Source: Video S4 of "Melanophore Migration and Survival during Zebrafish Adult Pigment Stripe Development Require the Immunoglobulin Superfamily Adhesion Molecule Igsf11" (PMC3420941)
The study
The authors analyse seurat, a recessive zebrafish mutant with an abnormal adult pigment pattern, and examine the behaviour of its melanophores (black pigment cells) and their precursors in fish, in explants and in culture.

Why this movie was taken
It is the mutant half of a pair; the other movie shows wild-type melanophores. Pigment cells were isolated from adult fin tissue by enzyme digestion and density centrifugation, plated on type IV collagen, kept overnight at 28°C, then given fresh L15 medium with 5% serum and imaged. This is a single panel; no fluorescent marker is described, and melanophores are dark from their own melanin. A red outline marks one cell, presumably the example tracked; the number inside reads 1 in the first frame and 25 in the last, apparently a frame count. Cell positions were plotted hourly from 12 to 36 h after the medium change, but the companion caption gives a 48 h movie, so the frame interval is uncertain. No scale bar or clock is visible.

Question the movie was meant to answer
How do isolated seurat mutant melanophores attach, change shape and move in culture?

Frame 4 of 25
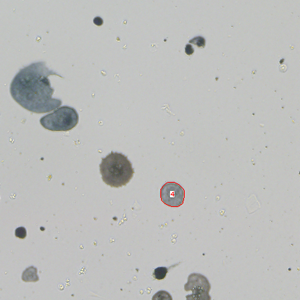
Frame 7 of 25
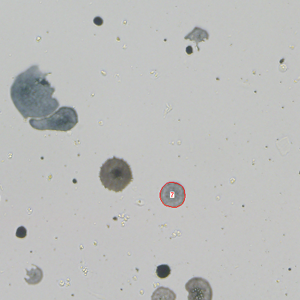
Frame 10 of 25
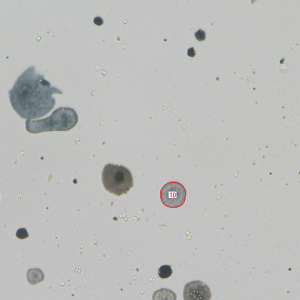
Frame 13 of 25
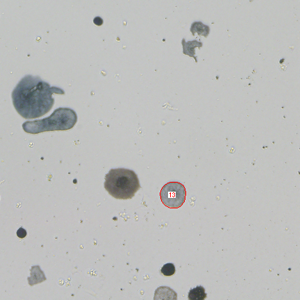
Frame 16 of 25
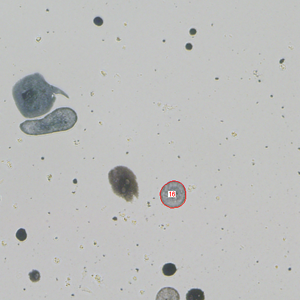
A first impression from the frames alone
Small pigmented bodies switch repeatedly between a flat pale sheet and a compact dark ball almost in place. Seen: the pair flattens at frames 5-7, balls up at 8, spreads raggedly at 13, is compact by 15, and one spreads again at 17 and 24. The compact dark cell flattens at 11-12, balls up at 13 and flattens again at 23-25. Inference: contraction repeatedly overcomes adhesion, giving an excitable or oscillating state rather than simple failure to attach. Melanosome aggregation inside a clear margin could mimic part of the area change. The bodies may lack nuclei, which would make this a property of the cortex alone.

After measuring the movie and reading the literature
Tiny pigment bodies repeatedly flatten and ball up
In one culture of mutant zebrafish black pigment cells, four of six small pigmented bodies flattened into wider shapes and returned to compact balls, some several times and with no detectable rhythm, but the movie cannot show whether the mutation causes this.

What cannot be tested comes first. There is no membrane or nuclear label, no inhibitor, no minute-scale imaging and only one field per genotype, so cause, mechanism and mutant specificity are open.

The paper describes seurat melanophores on collagen as poorly attached and rounded. The first reader noticed small bodies alternating between pale sheets and dark balls. This is real: 4 of 6 small bodies do it and two stay compact throughout. The small angular body goes from 212 px² to 54 at frames 11-12, is a sheet of 263 at 13, a ball of 56 at 18 and a sheet of 214 at 20, and ends as a speck. The pair, formed when a teardrop divides, spreads at 5-7, balls at 8, spreads at 13, balls at 15, and one member spreads again at 17 and 24. A dark cell expands only twice, at 11-12 and 23-25. A static ball varies by about 5%.

Shape change is the better reading for the pair and small body. Sheets have ragged, spiked edges, the upper ball moves, and pigment content returns to similar values on respreading. Vacated ground was within the background range in 10 of 10 measurable retractions. However, all 10 were rougher than the background median, and the roughest came close to the faintest visible ghost. Ball halo may explain this, but a faint remaining lamella is possible. For the dark cell, pigment dispersion is a serious rival.

If it is shape change, these bodies regain attachment after losing it, which is more than failure to attach. The rest of the interpretation is untested or unsupported: no rhythm was detected, and excitability, contraction and absence of a nucleus were not measured. The small body's decline suggests that slow death contributes.

Mutant specificity is not shown. Two wild-type fragments and one collapsed wild-type cell never respread, but 4 of 6 against 0 of 3 could be chance (Fisher 0.12), and bodies were chosen after looking. Larger wild-type cells do respread, about twofold.

The paper reports poor attachment, and its only figure of this experiment plots tracks and distances. The nearest opened paper, PMC10165398, shows that partial adhesion loss triggers active rounding that can reverse. What is left as new is spontaneous, repeated, irregular switching in small melanophore-derived bodies: a modest new case of a known kind. Useful next: membrane and nuclear labels, minute-scale imaging, and size-matched bodies in several fields of both genotypes.

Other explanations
1. Melanosome aggregation and dispersion inside a constant outline: about 20% for the pair and small body, about 40% for the dark cell. For: melanophores do this, epinephrine was in the dissociation solution, the dark cell expands concentrically about a fixed centre, and vacated ground is slightly rougher than the background median in 10 of 10 events. Against: ragged outlines and moving balls.
2. Slow death with protrusion and collapse: about 35%, can coexist with the best explanation. For: 1 of 4 switching bodies (the small one) ends as a 31 px² speck and the pair shrinks; the paper shows more mutant precursor death (Fig 8C). Against: a broad sheet is regained up to 17 frames after the first collapse (frames 3 to 20), and the dark cell ends expanded.
3. A general property of small or loosely attached pigment cells, not of the mutant: about 55%. For: 4 wild-type cells respread 1.78 to 2.12x. Against: 0 of 2 wild-type fragments and 0 of 1 collapsed wild-type cell respread. But 4 of 6 against 0 of 3 is not significant (one-sided Fisher 15/126 = 0.12; 0.21 with the two fragments only, by arithmetic).
4. Illumination, focus or drift: under 3% (flat background, static balls constant, no synchrony).
5. Tracking swap or debris: under 5%; identities within the touching pair are the weakest.

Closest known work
Nearest: PMC10165398 (passages opened). Partial loss of adhesion triggers ROCK-dependent contraction and further adhesion loss, so interphase cells round up, and detached cells can respread. Same: reversible rounding by loss of adhesion. Differs: enzyme-induced, not repeated or spontaneous. Left as new: spontaneous, repeated, irregular switching over many frames in small melanophore-derived bodies.
PMC3420941 (source, opened): same movie and poor attachment; no respreading described.
PMC12540046 (opened): commentary on blebbisomes, nucleus-free bodies of about 10 µm that bleb and move. Differs: blebbing, and nuclear status is unknown here.
PMC4552846 (opened): anucleate Dictyostelium fragments bleb. Differs: much faster, no sheet/ball switching.
PMC8982894 (opened): enucleated mouse blastomere fragments keep cortical waves; periods 80-150 s. Differs: fast, regular waves.
PMC2581916 (opened): spreading fibroblasts, edge contractions of about 18-25 s. Differs: local and fast.
PMC5206284 (opened): bistable lamellipodial fragments. Differs: both states are spread.
The searches (titles and abstracts only; allowance used up) returned no hour-scale switching in melanophores.

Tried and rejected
Regular period (none detected; 25 frames give weak power). Global cause (no positive synchrony; one anticorrelation, p = 0.01 uncorrected for three tests). Illumination or duplicated frames (excluded). First texture test used a high-pass filter that bled from the dark ball and gave raised values in every vacated area; replaced by raw intensity against shifted background patches, which still left 10 of 10 above the median. Pigment loss in balls (rejected where density recovers; not excluded for the small body after frame 21). S2 and S8 as replicates (rejected: fish-level pigment and fluorescent precursors). A complete blind size-matched census was not run: the a check printout was cut off at the last wild-type tracks, so the wild-type count covers listed tracks only.

